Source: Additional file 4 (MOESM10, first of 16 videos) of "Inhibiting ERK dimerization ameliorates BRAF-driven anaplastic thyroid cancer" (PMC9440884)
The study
The authors treat four human anaplastic thyroid cancer cell lines, two with BRAF mutations (8505c, OCUT2) and two with RAS mutations (CAL62, HTH83), with DEL-22379, a compound described as an inhibitor of ERK dimerization, or with the MEK inhibitor U0126, and test tumour-related behaviours.

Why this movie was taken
It is one representative video from the scratch assay. A confluent monolayer was treated with mitomycin C for 2 h to halt proliferation, scratched to make a cell-free gap, washed, and filmed in medium with 10% serum plus vehicle (DMSO), DEL-22379 (1 or 2.5 µM) or U0126 (10 µM). The file carries no label; from file order it is probably 8505c with vehicle, but line and treatment are not certain. Single transmitted-light view, no fluorescent marker. Wounds were followed for about 20–24 h; the 49 frames have no printed clock or scale bar.

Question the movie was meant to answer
How do the cells bordering the gap behave over time, and how much of the cell-free area do they occupy?

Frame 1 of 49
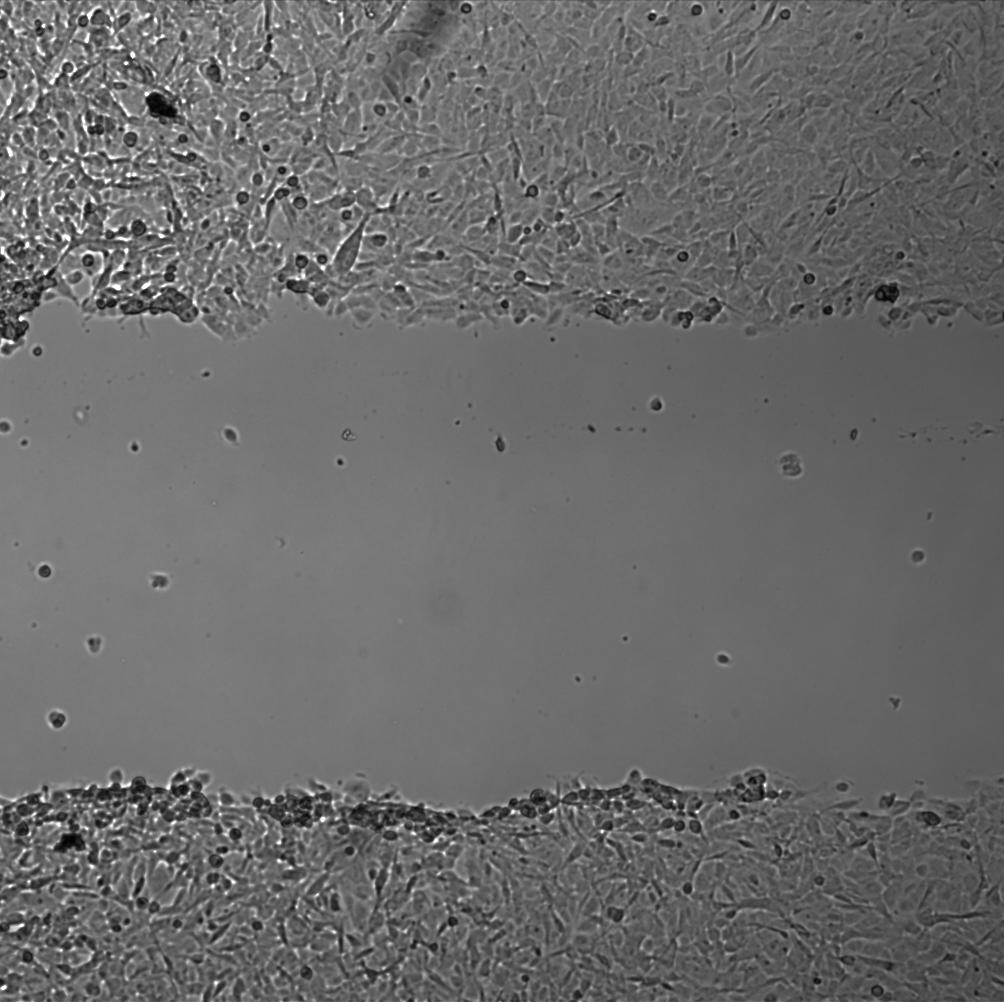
Two sheets of anaplastic thyroid cancer cells have just lost their neighbours along a scratch, and the cells at each border now have bare substrate in front of them. These dedifferentiated cells carry BRAF or RAS mutations that keep the RAF–MEK–ERK cascade active. In other migrating cells, a free edge releases contact restraint, Rac and Arp2/3 drive actin into lamellipodia, new integrin adhesions grip the substrate, and myosin pulls the body forward; ERK supports protrusion and adhesion turnover. Because mitomycin C crosslinks DNA and blocks division, any closure should mostly report migration and spreading, and the assay asks whether that movement needs MEK activity or ERK dimerization. This movie is probably the vehicle reference.

At this moment the cells have barely begun to respond. The gap spans a bit under half the field height, and both fronts are fairly straight. Within the sheets, polygonal and spindle-shaped cells are tightly packed, with a few rounded cells on top. Rounded, clumped cells line much of both margins, probably torn and rolled back by the scratch. Between them, some flat border cells already show thin, pale edges or fine processes, which may be early protrusions or remnants of stretched cells. The few isolated round bodies in the gap are probably detached cells and fragments.

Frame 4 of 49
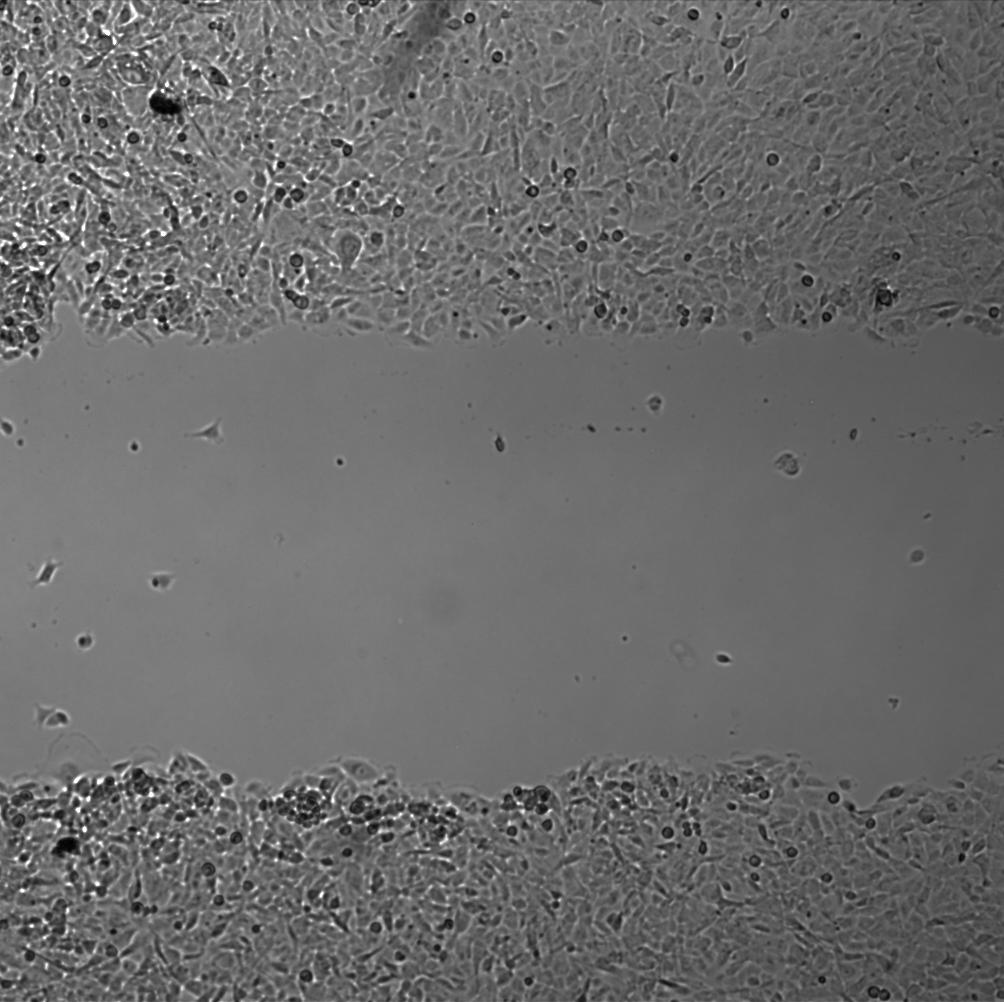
The border cells have moved from recoil to spreading: they re-grip the substrate and push thin lamellae into the gap, probably through Rac–Arp2/3 actin assembly and new integrin adhesions. Along the lower margin, the continuous rim of rolled-up cells has broken into separate clusters as flat cells emerge ahead of it, one with a wide, faint, arc-shaped lamella. On the upper margin, a compact clump has loosened into the sheet. Both fronts have advanced only slightly, roughly a cell width or less in most places, so the early gain is probably mostly spreading, with little net migration yet.

Behind the edge, many spindle cells have become broader and more polygonal, perhaps recovering from the stress of scratching and washing.

One earlier reading needs correcting: some isolated bodies in the gap are live cells. One went from round to spindle to three-pointed, and at least two others flattened, adding occupied area without front advance. Several small bodies stayed inert, probably debris.

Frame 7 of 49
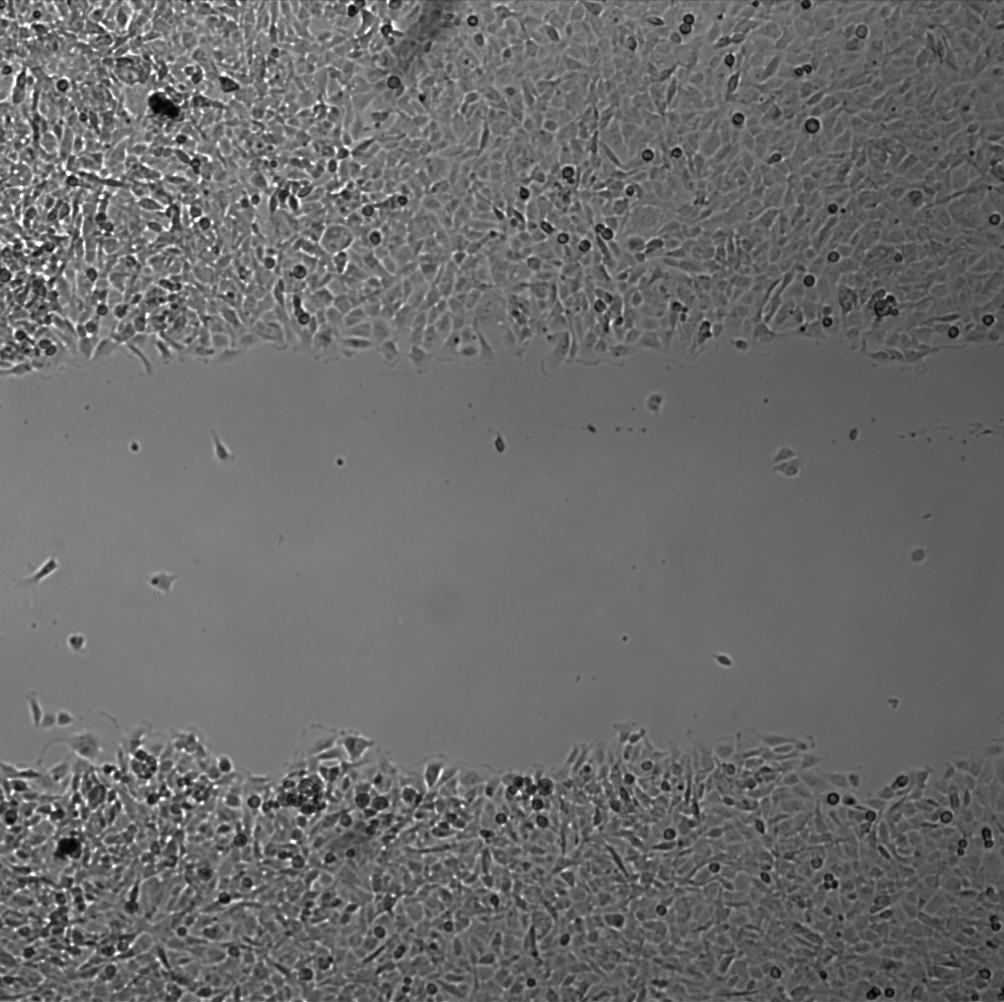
The border cells are now migrating as well as spreading. Along most of both margins the sheets have advanced by about another cell width, narrowing the gap by roughly a tenth. On the lower border, the cell with the wide arc-shaped lamella has moved its body forward into the area it had covered, the expected sequence of protrusion, adhesion and then myosin-driven pulling. Both sheets stay largely continuous, so cell contacts probably hold while edge cells lead. Near both fronts, several spindle cells now point into the gap, suggesting that polarity is reaching followers.

The rounded clusters on the lower margin barely move, and flat cells pass ahead of them, so substrate-gripping cells drive closure.

In the gap, the three-pointed cell retracted, rounded, then elongated along a new axis: it is motile but lacks a stable direction. One compact body resolved into two adjoining cells, probably an adhering pair loosening, though division that escaped mitomycin C cannot be excluded.

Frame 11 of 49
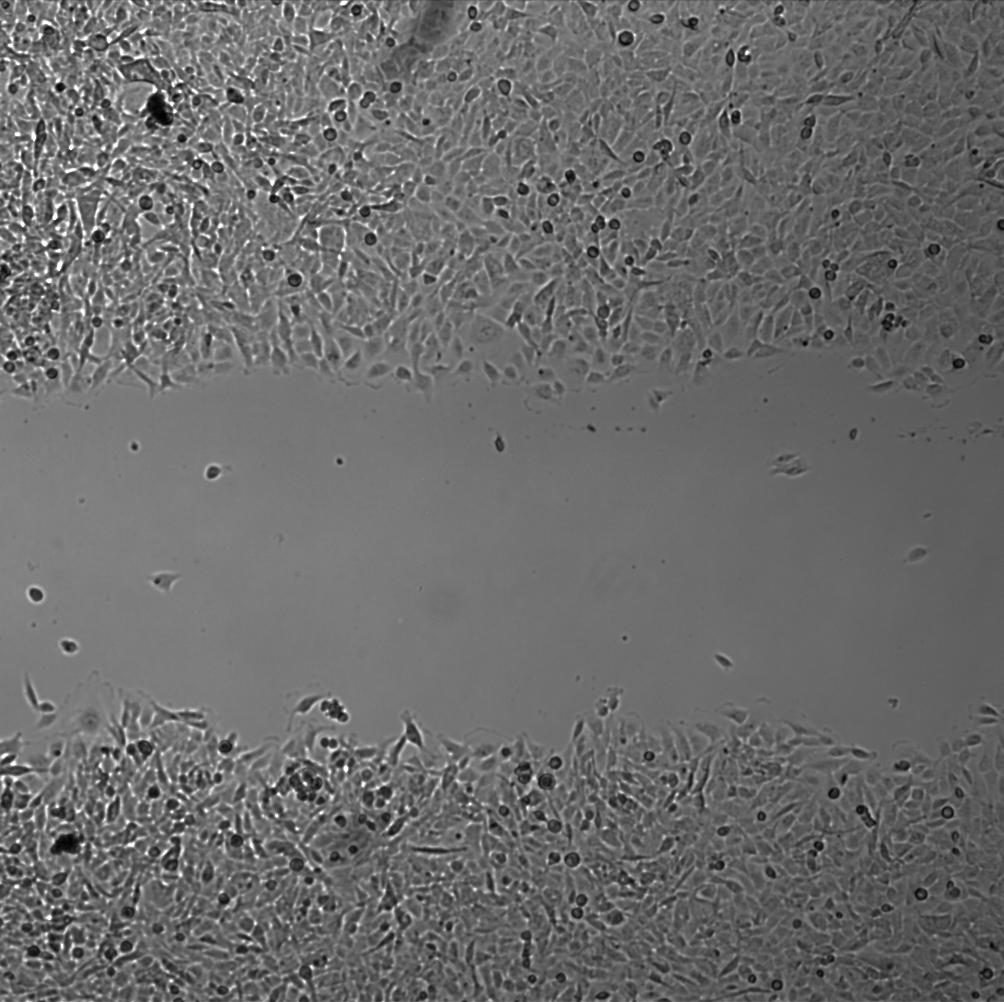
Both sheets keep migrating at a similar pace. Each front gains roughly another cell width, so the gap loses about another tenth. Near the upper margin, cells are more elongated toward the gap and more loosely packed, suggesting that leaders pull on followers through their junctions and spread the sheet behind them. On the lower border, the cell with the arc-shaped lamella has grown into a very broad, thin fan and carried its nucleus forward, consistent with sustained Rac–Arp2/3 protrusion.

One flat cell at the tip of a lower-border bulge becomes knobby, then resolves into a cluster of small round bodies while its neighbour keeps its lamella. This looks like apoptotic blebbing, perhaps from mitomycin C or scratch damage, though a clump of rounded cells is possible.

In the gap, two spindle cells round up and make little directed progress, whereas the fronts advance steadily; contact with the sheet may help stabilise polarity. The adhering pair now appears to contain more than two cells, making my earlier count of two doubtful.

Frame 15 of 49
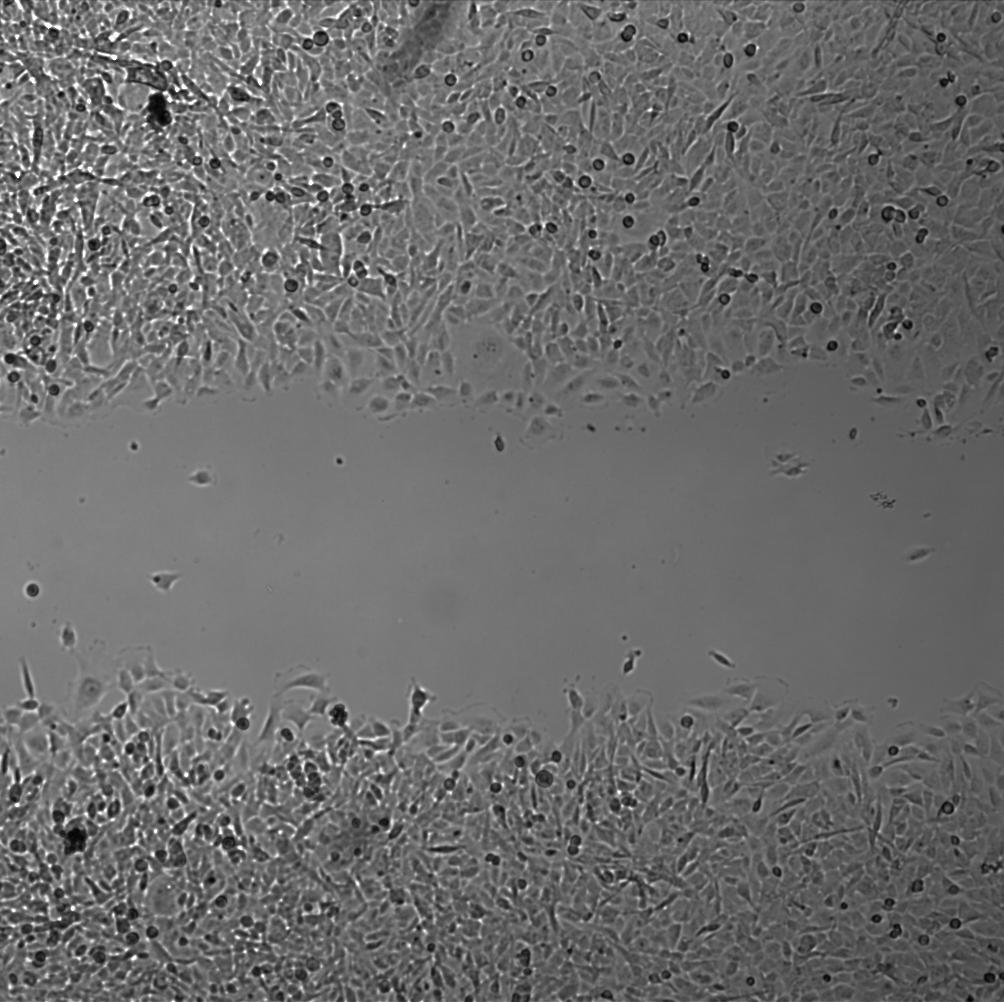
The two sheets keep closing the wound by collective migration, taking roughly another tenth of the gap. Movement extends behind the leaders: one unusually large, flat cell several rows behind the upper margin moves toward the gap with its neighbours, as expected if junctions and shared traction carry followers forward. Such giant cells are common in anaplastic carcinoma. A separated cell just ahead of this margin holds its place until the front reaches it.

On the lower border, leadership is shared. Cells beside the broad fan-shaped cell now extend their own wide lamella and draw level with it. Farther along, the neighbour of the blebbed cell spreads into a crescent-shaped lamella and pulls forward, trailing a narrow rear. The blebbed clump darkens, stays compact and is left behind, which favours death or lost adhesion over recovery.

In the gap, the cell that was three-pointed early on flattens again after rounding, while a second, pointed cell has hardly moved since the start. A compact, elongated body now lies just ahead of the lower border, possibly a cell leaving the sheet.

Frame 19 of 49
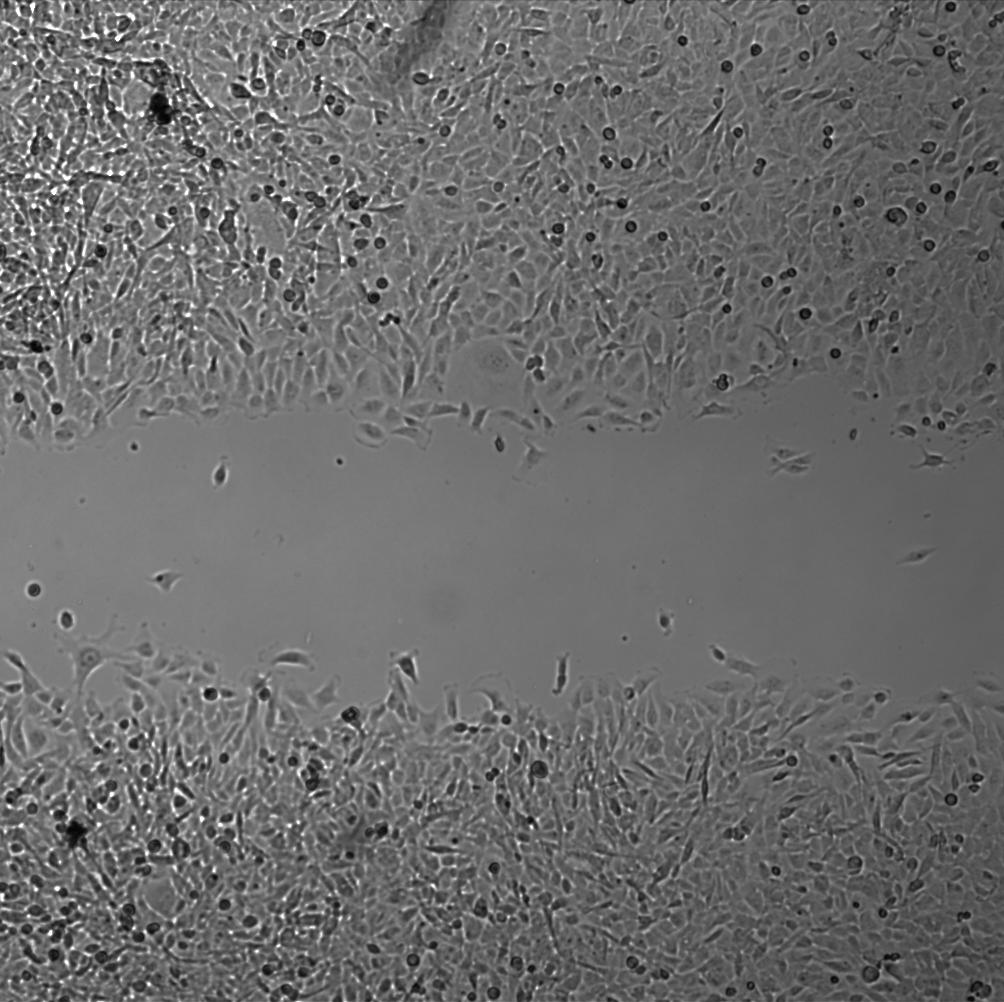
The sheets are still closing collectively, taking roughly another tenth of the gap, but some leaders now loosen their ties to followers. On the lower border, the crescent-shaped cell pulls clear of its neighbours, and the fan-shaped cell becomes star-shaped, with long processes replacing its single lamella as its nucleus moves forward. A lone cell crawls steadily away from this border, and flat leaders also separate from parts of the upper margin. Traction probably exceeds junction strength here; weak cell–cell adhesion is common in anaplastic carcinoma, but junctions are not visible.

Elsewhere, contact still organises movement. Behind part of the upper margin, followers form a palisade pointing into the gap, and the giant cell keeps advancing among them.

One isolated gap cell repeatedly rounds and re-extends along new axes with only a short net shift, so its protrusive machinery works without stable polarity. The blebbed clump remains dark and compact while neighbours pass, further favouring death or lost adhesion.

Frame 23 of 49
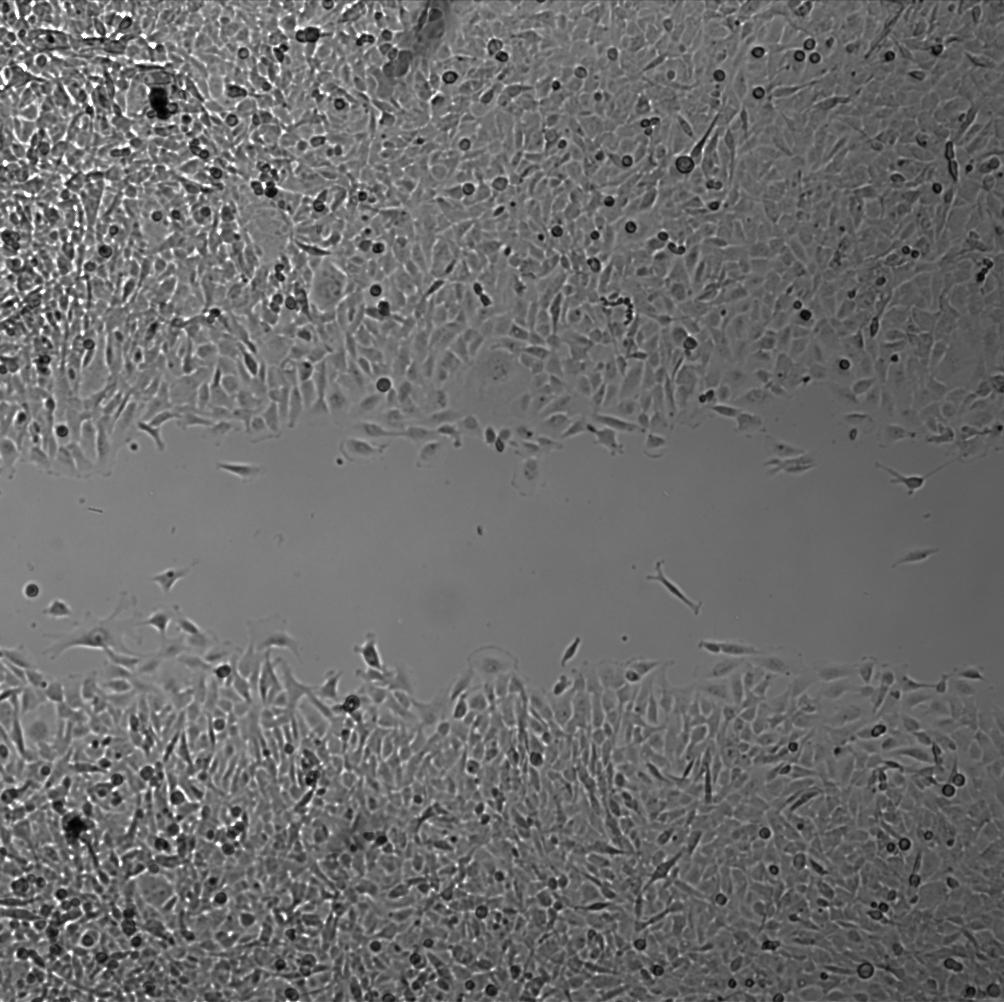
Both sheets are still closing collectively, taking roughly another tenth of the original gap, and leadership keeps passing between border cells. On the lower front, a cell that had only a narrow hooked lamella opens it into a broad half-disc with its nucleus carried forward behind it, as expected of persistent branched-actin protrusion with firm adhesion. The crescent-shaped leader broadens as followers close up behind it, so its break from the sheet was temporary, weakening my suggestion that traction was overcoming junctions there. Some upper border cells now lie parallel to the edge, perhaps under tension along it.

The isolated gap cell rounds fully, flattens, contracts, then stretches out roughly perpendicular to its former axis, with little net travel: adhesion and polarity are being rebuilt repeatedly. The cell that left the lower border spreads, then becomes a long spindle with forked ends and moves farther out. A round body near that border flattens too, so it was alive.

Deep in the upper sheet, a very large flat cell rounds into a sphere, then splits into several bodies within one interval, and flat cells soon cover most of the spot. A second sphere draws out into two bodies in a row. These look like a multipolar and a bipolar division that mitomycin C did not stop, although dying cells also round and fragment.

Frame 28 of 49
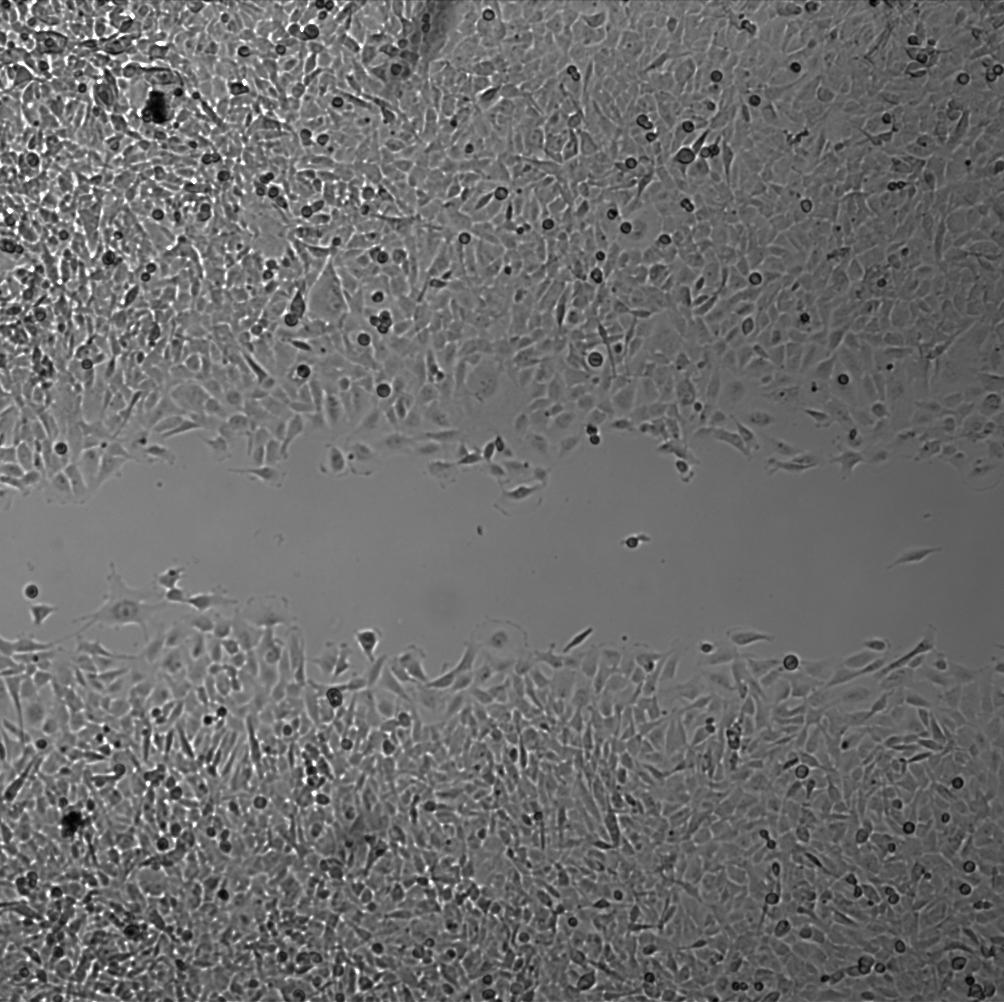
The sheets are still closing collectively, by up to about a tenth of the original gap, and the advancing margins are now taking up cells that stood ahead of them. The repeatedly rounding cell near the upper border stayed almost in place until the front arrived; it now stretches along that edge in contact with it. Lower-border leaders likewise reach the pointed cell that had hardly moved, while the half-disc cell carries its lamella and nucleus forward together.

The cell that left the lower border shows rear release limiting migration: its forked front and body move outward while a thin tail stays anchored and lengthens, then the tail retracts and the body becomes compact. In other cells, myosin pulling and calpain cutting of adhesions, partly driven by ERK, free the rear.

Several rows behind the upper edge, a large oval cell becomes a wedge, broad toward the gap and tapered behind, so followers also polarise. In the upper sheet, the two bodies drawn from one sphere flatten back among their neighbours, which favours division over death there. On the lower border, one flat cell narrows to a spindle and then rounds into a sphere, as cells do on entering mitosis or dying.

